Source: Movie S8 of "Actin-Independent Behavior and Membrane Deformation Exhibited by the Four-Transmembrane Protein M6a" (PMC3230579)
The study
M6a is a very hydrophobic membrane protein abundant in the nervous system. The authors express it in cultured cells and study the cell protrusions seen with over-expression, the effect of an anti-M6a antibody, and how M6a molecules behave in the membrane.

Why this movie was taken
It belongs to the single-molecule part of the study. GFP-M6a (GFP fused to the N-terminus of M6a) is expressed at a low level in thin Xenopus XTC cells spread on poly-L-lysine-coated glass, so that separate fluorescent spots can be followed. Each bright spot is thought to be one or a few GFP-M6a molecules. No drug or antibody is mentioned for this movie. The caption does not name the cell line; XTC is taken from the methods and results. Single greyscale fluorescence panel, no second marker. Frames are 200 ms apart; the printed clock runs from 00.000 to 06.615, read as seconds. Scale bar (white, under the clock) 5 µm.

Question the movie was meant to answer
How do individual M6a spots move, and does their movement depend on where they are in the cell?

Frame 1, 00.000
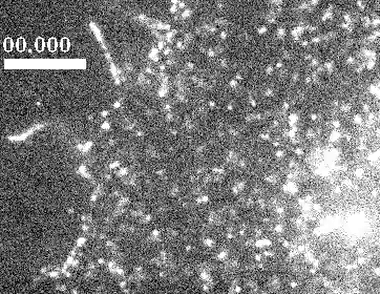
M6a crosses the plasma membrane four times, so in these flat XTC cells each GFP-M6a molecule should drift laterally in the lipid bilayer unless something holds it, such as clustering with other M6a, the membrane skeleton or adhesion to the poly-lysine surface. Low expression leaves the molecules sparse enough to follow, and the movie asks whether their mobility differs between the open lamella and the cell's edge and protrusions.

At this moment GFP-M6a is unevenly spread. The thin lamella carries scattered spots, some compact and bright, others faint and smeared; the smeared ones may be molecules that moved during the exposure, though out-of-focus signal would look similar. Brighter spots line parts of the cell margin. Beyond it, two slender protrusions, about 2 and 4 µm long and probably filopodia, are labelled almost continuously, so M6a is dense there. That could reflect retention, but a thin tube also packs much membrane into a narrow line. Toward the thicker cell body the signal merges into saturated patches, probably Golgi or endosomal M6a plus overlapping membrane, where single molecules cannot be resolved. One frame shows where M6a is, not yet how it moves.

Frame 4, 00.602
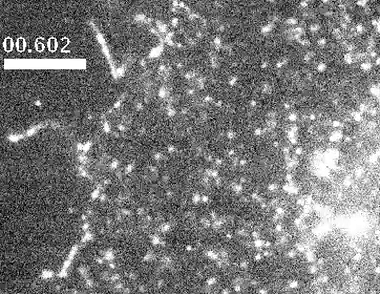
M6a is mobile in the open lamella but not uniformly so. Over 0.6 s roughly a third of the compact lamellar spots have no successor within 0.3 µm one frame later, while a minority hardly move, including one bright and one small spot that stay in place. No shared direction is apparent, which fits lateral diffusion better than directed transport. The held spots may be molecules trapped by clusters, skeleton or substrate. Beside the bright held spot a second one separates out and is resolved about 0.5 µm away on the side facing the margin. The held spot itself does not move, so this looks like a mobile molecule leaving or passing a held one, although a newcomer would look the same. With 200 ms steps, blinking or bleaching can mimic such jumps.

At the margin and in the protrusions, the M6a-rich outline persists while signal within it shifts: the tip of the upper protrusion dims and its base brightens, and beads on the lower edge merge into a line. M6a there is probably sliding along the membrane. The protrusions keep their shape, and a spot on the bare glass stays put, so stage drift is not the cause.

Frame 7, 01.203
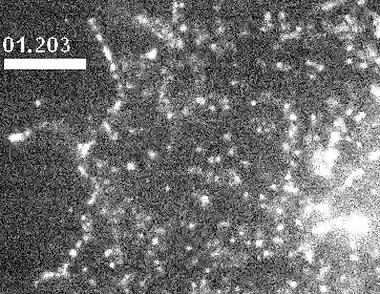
GFP-M6a keeps shuffling in the lamella, and the pair of spots described earlier has become one. The partner on the margin side moves from about 0.5 to 0.4 µm within 200 ms and then merges, and a single bright spot remains for the next two frames. The bright spot keeps its position within a few hundredths of a micron throughout, so one mobile molecule appears to be visiting a held one rather than two molecules drawing together. Loose association or a small confining domain would explain the return, but a chance encounter or bleaching of the partner would look the same. The fixed small spot nearby still does not move, so mobile and trapped M6a coexist.

At the margin, M6a redistributes along a nearly constant outline: beads on the lower edge fuse into a continuous line, then break into beads again. In the left protrusion, signal spread along the outer half gathers at the tip, while the upper one changes from a line to beads. This suggests movement along the edge and tubes, possibly guided by their narrow or curved membrane. The spot on bare glass dims and recovers in place, so brightness changes alone do not prove movement.

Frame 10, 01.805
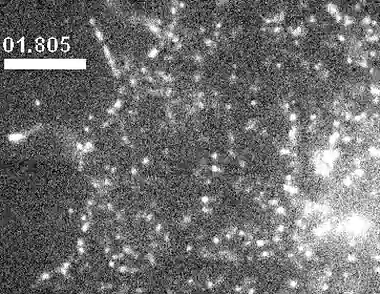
M6a's mobility is starting to look dependent on place. In the open lamella only a little over half of the compact spots have a successor within 0.3 µm in the next frame, and the smeared ones cannot be matched at all. Related four-transmembrane proteins such as CD9 diffuse at about 0.2 µm²/s (PMC4036545), or roughly 0.4 µm in 200 ms, which approaches the spacing between spots, so identities are easily swapped. The bright lamellar spot holds its position while a fainter neighbour appears about 1 µm away and comes to about 0.7 µm in steps of 0.3 µm or less, so a slower, trackable molecule is also present.

Toward the cell body, a short row of bright spots holds its place, while another spot between them wanders a few tenths of a micron. The held ones may be vesicles or anchored clusters rather than single surface molecules.

At the protrusions, the left tip stays M6a-rich while its shaft brightens and fades, suggesting retention at the tip. In the upper one, signal concentrated near the base spreads into a line along the shaft, as sliding would produce. The lower edge again changes from beads to line to sparser beads.

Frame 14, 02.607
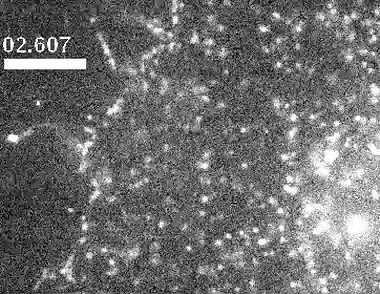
M6a includes held and slowly wandering molecules as well as fast ones, with the held ones commoner toward the cell body. The bright lamellar spot and the small fixed spot keep their places, and so do several others in the lamella that I had not singled out, besides those nearer the body. About half of the compact lamellar spots relocate beyond reach each frame, but one moves only 0.2-0.3 µm per frame twice, then smears, as a slowly diffusing molecule or small cluster might. The bright spot's neighbour stays on one side, 0.7-1.0 µm away, and moves about 0.1-0.3 µm per frame. That is too far for one tight complex, and the neighbour is wandering rather than held at its own site.

The left protrusion was underestimated: a faint arc links it to the margin, making it nearly 5 µm long. Its blurred middle may lift off the glass. M6a stays concentrated at its tip while the shaft fades and refills. In the upper protrusion, signal beads, then lines the shaft, leaving a gap below a tip spot, consistent with sliding within a stable tube.

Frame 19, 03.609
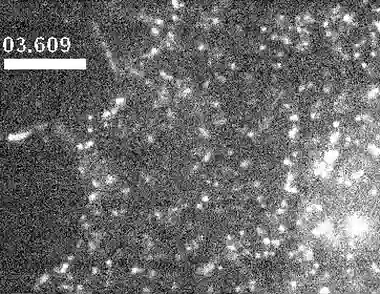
M6a mobility in the lamella looks graded rather than split into two classes. Besides the several held spots, three lamellar spots or small groups wander up to a few tenths of a micron per frame yet remain within about 0.5 µm for 0.8-1 s. Slow diffusion of small clusters or loose confinement would explain this, though newcomers could be replacing them. The held spot's neighbour closes from 0.9 to about 0.5 µm, then backs off slightly, continuing its wandering.

Nearer the cell body, several spots keep their places, supporting slower M6a there, while one among them moves in small steps.

Two lone spots on the bare glass go out between 02.607 and 03.007 without moving, one in a single 200 ms step and the other over two. Abrupt loss is what bleaching of one or a few GFP molecules should look like, so lamellar spots can disappear the same way without diffusing off.

In the left protrusion, M6a stretches from a compact tip spot into a streak about 1.3 µm long, suggesting retention in a distal zone rather than at one point. The upper protrusion loses its tip spot and dims to a thin line while the margin breaks into sparse beads; outflow and bleaching could both contribute.

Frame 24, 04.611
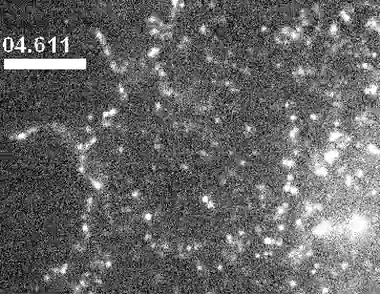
M6a keeps exploring its surroundings around points where some molecules are held. The bright lamellar spot stays put, but its neighbour merges with it, stretches it, then resolves about 0.5 µm away, roughly a quarter-turn round from where it approached. Loose confinement would explain this, but exchange with a newcomer would look the same. Another lamellar spot wanders about 0.5 µm toward the margin and merges with a faint spot that has been held there much of the time, so its last 0.4 s of near-stillness may partly be the held spot. The row near the cell body keeps its outer members in place, though these may be vesicles. One held spot farther along the lamella goes out within 200 ms without moving away, probably by bleaching.

At the edge, M6a re-forms a line along the stretch below the left protrusion's base, while the lower edge stays gapped. Average margin signal hardly changes, so this is rearrangement rather than refilling. In the left protrusion, the tip patch compacts, then dims and spreads along the shaft, suggesting leaky rather than permanent tip retention. The upper protrusion goes from a thin line to beads with a brighter outer part, again consistent with movement along a stable tube.

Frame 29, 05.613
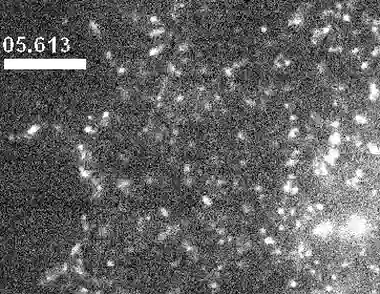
M6a now gives its clearest trackable motion in the lamella. A bright spot, probably the one that had wandered toward the margin, leaves the faint held spot behind and moves in steps of about 0.1-0.3 µm, ending about 1 µm closer to the cell body. Every step is inward, but it follows movement the other way, so slow diffusion of a molecule or small cluster suits it better than steady transport; a carrier vesicle reversing direction is still possible.

Two held spots, one in the lamella and one nearer the cell body, go out between 04.812 and 05.012 after long steady brightness, with no spot moving away. Single-step bleaching of one or very few held GFP-M6a molecules is likely, although abrupt release could look similar. The bright held spot stays put while its neighbour merges with it and remains unresolved for about 0.6 s, again suiting loose confinement. The row near the cell body mostly holds.

In the left protrusion, the M6a-rich patch spreads, then compacts about 1.4 µm short of the tip, leaving the tip dim. This strengthens leaky retention. In the upper protrusion, signal thins to separate patches, and the outermost returns almost to where the tip spot sat earlier. M6a is therefore refilling existing tube, with no need for tip extension.

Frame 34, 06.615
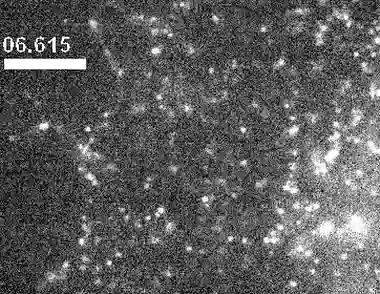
M6a wanders at different speeds among molecules that stay held. The bright lamellar spot that probably made the inward run now hops back and forth within about 0.3-0.4 µm for a second, beside a fainter spot that partly merges with it. It jitters far more than the truly held spots, which stay within a few hundredths of a micron, and slow diffusion could linger this way by chance, so capture is not shown. The older held spot, the small fixed spot and the faint one the inward mover left behind keep their places. A new spot lingers about 1 µm from the mover for at least 0.4 s, while many fainter ones still cannot be followed. The row near the cell body mostly holds.

In the left protrusion, the M6a patch lengthens into a streak and compacts again while sliding about 0.6 µm nearer the cell, leaving the tip dim. Its average speed, about 0.6 µm/s, is several times faster than actin retrograde flow (1-5 µm/min, PMC2518865). Independent diffusion should spread a patch, so a cluster or small membrane bulge drifting along the tube is plausible; tilting of the tube out of focus is less likely but possible. Along the lower edge, line and beads alternate within 200 ms, ending sparse. In the upper protrusion two patches keep nearly the same place for about 1 s before a thin line reappears between them, so some M6a in tubes also pauses.

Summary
M6a spans the plasma membrane four times, so it can drift within the bilayer unless something holds it. In the open lamella, a little over half of the compact GFP-M6a spots have a successor within 0.3 µm after 200 ms and about a third after 1 s (chance, about a tenth), as expected for lateral diffusion mixed with blinking and bleaching. A minority is held: a bright spot and a small one stay within a few hundredths of a micron from 00.000 to 06.615, and several other lamellar sites and many spots near the cell body also persist. Some held spots go out in one step without leaving (04.410-05.012), as do lone spots on bare glass (02.607-03.007), probably by bleaching of one or a few molecules. Between these extremes, some molecules wander slowly. The bright spot's neighbour approaches, merges and reappears on another side (01.404-04.611). Another spot drifts toward the margin, then about 1 µm inward (03.609-05.613), and then hops locally.

At the margin and in two probable filopodia, M6a is concentrated and rearranges between lines and beads, although some margin beads keep their positions. In the left protrusion, tip-rich M6a (01.203-02.607) spreads (03.609-04.611), and a patch slides to about 2 µm short of the tip (05.412-06.615). Bleaching contributes to the overall dimming.

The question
Partly answered. M6a spots mostly move without a shared direction, and their behaviour depends on place. After 1 s about two thirds of spots near the cell body still have a spot within 0.3 µm, against one third in the lamella. At the margin the figure is also about two thirds: beads and lines exchange signal along a stable outline, yet several beads hold their place for nearly the whole movie. M6a at the edge is therefore a mixture of moving and held signal.

The movie cannot show whether diffusion itself is slower at the edge: narrow geometry confines any membrane protein, corners of the outline may look like fixed beads, spots overlap, and lost identities bias tracking toward slow ones. Stationary spots near the cell body may also be vesicles, and a few could lie on the glass, where fixed spots also occur. Measured tracks at faster rates are needed.

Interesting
1. An M6a patch leaves the left protrusion's tip and slides toward the cell at about 0.7 µm/s (05.412-06.615), much faster than actin retrograde flow (1-5 µm/min, PMC2518865). The displacement is fairly certain. Its cause, a drifting cluster, a membrane bulge or tube tilting, is uncertain. Photoactivating M6a at the tip beside a membrane-anchored fluorescent control, with a second marker for tube shape, would help separate these. Latrunculin is a poor test here, since the study's companion movie shows that it removes such filopodia, while lamellar spot turnover stays similar.

2. M6a may be held at fixed sites. The persistent spots are clear, and single-step loss of some suggests one or few molecules. What holds them is unknown; repeated visits by the bright spot's neighbour (00.602-05.613) support attraction only weakly, and the inward mover's later hopping does not show capture. Fast two-colour tracking with adhesion, clathrin and actin markers, repeated on a different coating, would test this.

3. A row of bright spots near the cell body keeps most members in place, while another spot wanders among them. The row is clear; its identity is not. It could be docked endosomes or anchored clusters. Endosome and microtubule markers, nocodazole, and surface-only labelling of an extracellular tag would distinguish these.

